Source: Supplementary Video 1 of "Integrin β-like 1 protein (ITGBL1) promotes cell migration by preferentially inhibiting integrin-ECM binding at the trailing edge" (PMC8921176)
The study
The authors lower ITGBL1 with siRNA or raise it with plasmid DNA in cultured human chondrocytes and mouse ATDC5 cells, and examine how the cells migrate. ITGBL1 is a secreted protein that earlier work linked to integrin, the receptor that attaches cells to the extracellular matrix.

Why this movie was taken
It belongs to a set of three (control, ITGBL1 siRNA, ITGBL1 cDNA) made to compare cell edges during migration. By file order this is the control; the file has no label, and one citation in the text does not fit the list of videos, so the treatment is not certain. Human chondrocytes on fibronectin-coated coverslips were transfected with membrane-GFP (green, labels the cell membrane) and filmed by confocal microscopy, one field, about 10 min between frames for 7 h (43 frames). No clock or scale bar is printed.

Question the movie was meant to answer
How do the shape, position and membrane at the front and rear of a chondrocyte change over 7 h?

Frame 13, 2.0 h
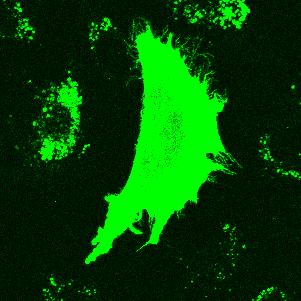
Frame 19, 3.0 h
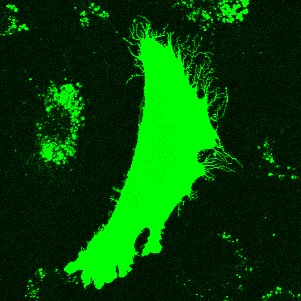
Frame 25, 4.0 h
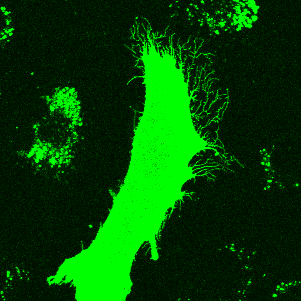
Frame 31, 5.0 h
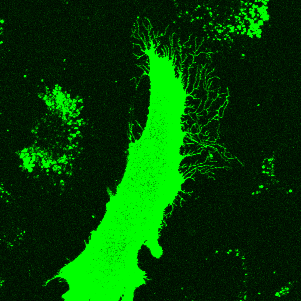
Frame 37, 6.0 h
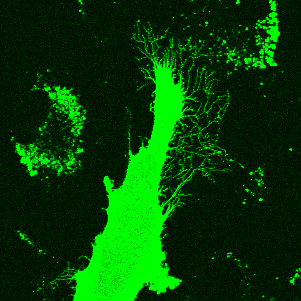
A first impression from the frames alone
A tiny tuft fixed to the substrate for hours becomes the place where a new side protrusion starts. Seen: a small corner or tuft appears on this flank at about 2.0-2.3 h and stays at nearly the same place until about 5.3 h while the cell remodels around it. At 5.5 h a blunt lobe swells there. By 6.0 h this becomes a finger, then a thread (6.2-6.5 h), a sheet (6.7 h) and a thread again (7.0 h), with its tip almost fixed. The finger points toward the rear, against the direction of travel. Inference: a long-lived adhesion or retained tether may act as a local memory that seeds later protrusion. The notes treated the finger as new and did not link it to the old tuft. In other cells, retraction fibres are known to guide re-spreading.

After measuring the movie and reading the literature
Old membrane tuft marks where a side-arm grows
In one crawling cartilage cell, a tiny tuft on its side lasted almost three hours and a side-arm then grew and shrank repeatedly at that spot, but counts do not show that new arms prefer old tufts, and whether the tuft caused the arm was not tested.

What failed comes first. The claim that an old tuft seeds a later side-arm needs a cut or release of the tuft and an adhesion marker; neither exists for this movie. The test that could be run, whether new lobes start at old tufts more often than chance, did not support it in this cell: 4 of 12 lobes versus 3.3 expected, and 1 of 8 versus about 2.2 once this site's own events are left out. An edge-wide test agrees (ratio 0.97). With so few events a weak bias could be missed.

What is seen, at 1 site in 1 of 3 cells, is this. A migrating cell leaves thin membrane threads where its edge withdraws. On the flank facing the crescent-shaped neighbour, a tuft is present in every frame from 12 to 33. At 5.5 h a lobe swells there, followed by a finger at 6.0 h, a thread, a sheet at 6.7 h and a ragged finger or thread at the end. The outgrowth stays near one place, its upper end varying by about 16 px, and points rearward.

Two parts of the first reading do not hold. The corner at 2.0-2.3 h is the trailing corner of an older side lobe; by frames 17-19 two tufts lie side by side and the upper one persists, so the clean lifetime is about 2.7 h. And the tuft was not fixed: its tip moved about 10 px with the neighbouring edge (r = 0.87) while fibres on the opposite flank shifted 0-2 px sideways, becoming stationary only near 4.5 h.

In the other two movies the picture is mixed. By eye, both show re-growth over retained fibres: an arm thickens along a fibre bundle and thins back within an hour, a retained process repeatedly swells, and a rear lobe moves back over its own fibres. By count, other2 has 5 of 29 events at old tufts (3.7 expected). Other3 has 15 of 68 (8.7 expected, p = 0.019), but that excess holds in 6 of 24 settings and the edge-wide test points the other way.

The narrow reading is that this one site re-spread at retained membrane, with coincidence and corner geometry as live rivals. Adhesion, cause and memory are untested.

The paper measures rear fibres and describes backward movement in siRNA cells but not this flank event. The nearest opened work shows lamellipodia cycling over adherent filopodia. What is left as new is only the long delay, flank position and rearward direction in a single cell.

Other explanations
R1, coincidence of place (about 25%). For: 16-43% of the scored edge lies near an old tuft in the event frames, and 4 of 12 lobes start there versus 3.3 expected, p=0.43; lobes also start without an old tuft (f22 at 132,137; f38 at 95,227). Against: several outgrowth cycles at one place. Only 12 events, so power is low. 
R2, corner geometry or tension (about 20%): the retreating upper flank leaves a corner and the cell protrudes from corners anyway; the tuft is a passenger. For: the tuft crept with the edge (r=0.87), and the lobes came only when the neck and corner were forming. Against: the tuft existed well before the neck. Not separable here from the main reading. 
R3, imaging artefact (drift, focus, saturation; about 3%). Against: retained fibres shift only 0-2 px in x, no consecutive frames are duplicated, the outgrowth lasts many frames. Saturation hides thickness, so blebs and lamellipodia are not told apart.

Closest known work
Nearest that I opened: PMC4167701 (passages read). In spreading fibroblasts, lamellipodia repeatedly advance over and retreat from filopodia with shaft adhesions. Same: a thin anchored process with cycles of sheet advance and withdrawal. Differs: leading edge of spreading cells, with an integrin marker. Left as new: only the delay of almost 3 h, the flank position and the rearward direction, in 1 cell. 
PMC3791455 (passages read): macrophage filopodia that hold bacteria long enough induce a local lamellipodium. Same: a held thin process precedes a sheet. Differs: cell type, target and a scale of seconds to minutes. 
PMC9106588 and PMC10104879 (passages read): activated-integrin adhesions (PMC9106588), proposed to be remodelled focal adhesions (PMC10104879), anchor mitotic retraction fibres. Differs: mitosis, no side-arm in the passages read. 
PMC8185649 (passages read): WAVE complex associates with saddle-curved membrane; a possible mechanism only. 
PMC3914813 (abstract opening in a check, not opened): lamellipodia repeatedly appear and retract in all directions. 
From memory only, not found by search: post-mitotic re-spreading along retraction fibres, and curvature-triggered re-protrusion at retracted edges (a check searched one title and did not return it).

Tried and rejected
Edge-wide permutation test, outward gain near old tufts versus elsewhere: non-front ratio 0.97 main (p=0.49), 1.53 other2 (p=0.04), 0.71 other3 (p=0.93); flank only 1.02, 1.05, 0.64; whole edge 0.72, 1.53, 0.89. No consistent effect. 
Event test: 4 of 12, 5 of 29, 15 of 68 at old tufts; p=0.43, 0.30, 0.019. It finds the known lobes at f34, f37 and f42 (and f40 scored 5 of 8, not a hit) but misses f41. Its fourth hit is elsewhere (f35 at 176,201). Leaving out this site's four events, 1 of 8 hit versus about 2.2 expected (arithmetic on). 
Sweep of 24 settings per movie: p below 0.05 in 1 of 24 main (one more rounds to 0.05), 1 of 24 other2 (one more rounds to 0.05), 6 of 24 other3. At the stricter tuft brightness (110) with radius 4-6 px the main movie gives no hits at all, so there the test misses even this dim tuft and its negatives do not count. No correction for multiple settings; events within a cell are not independent, so p values are optimistic. 
Phase-correlation drift was noisy by a few px in y; template matching used instead. 
Not possible here: adhesion or actin markers, laser cutting, many cells.

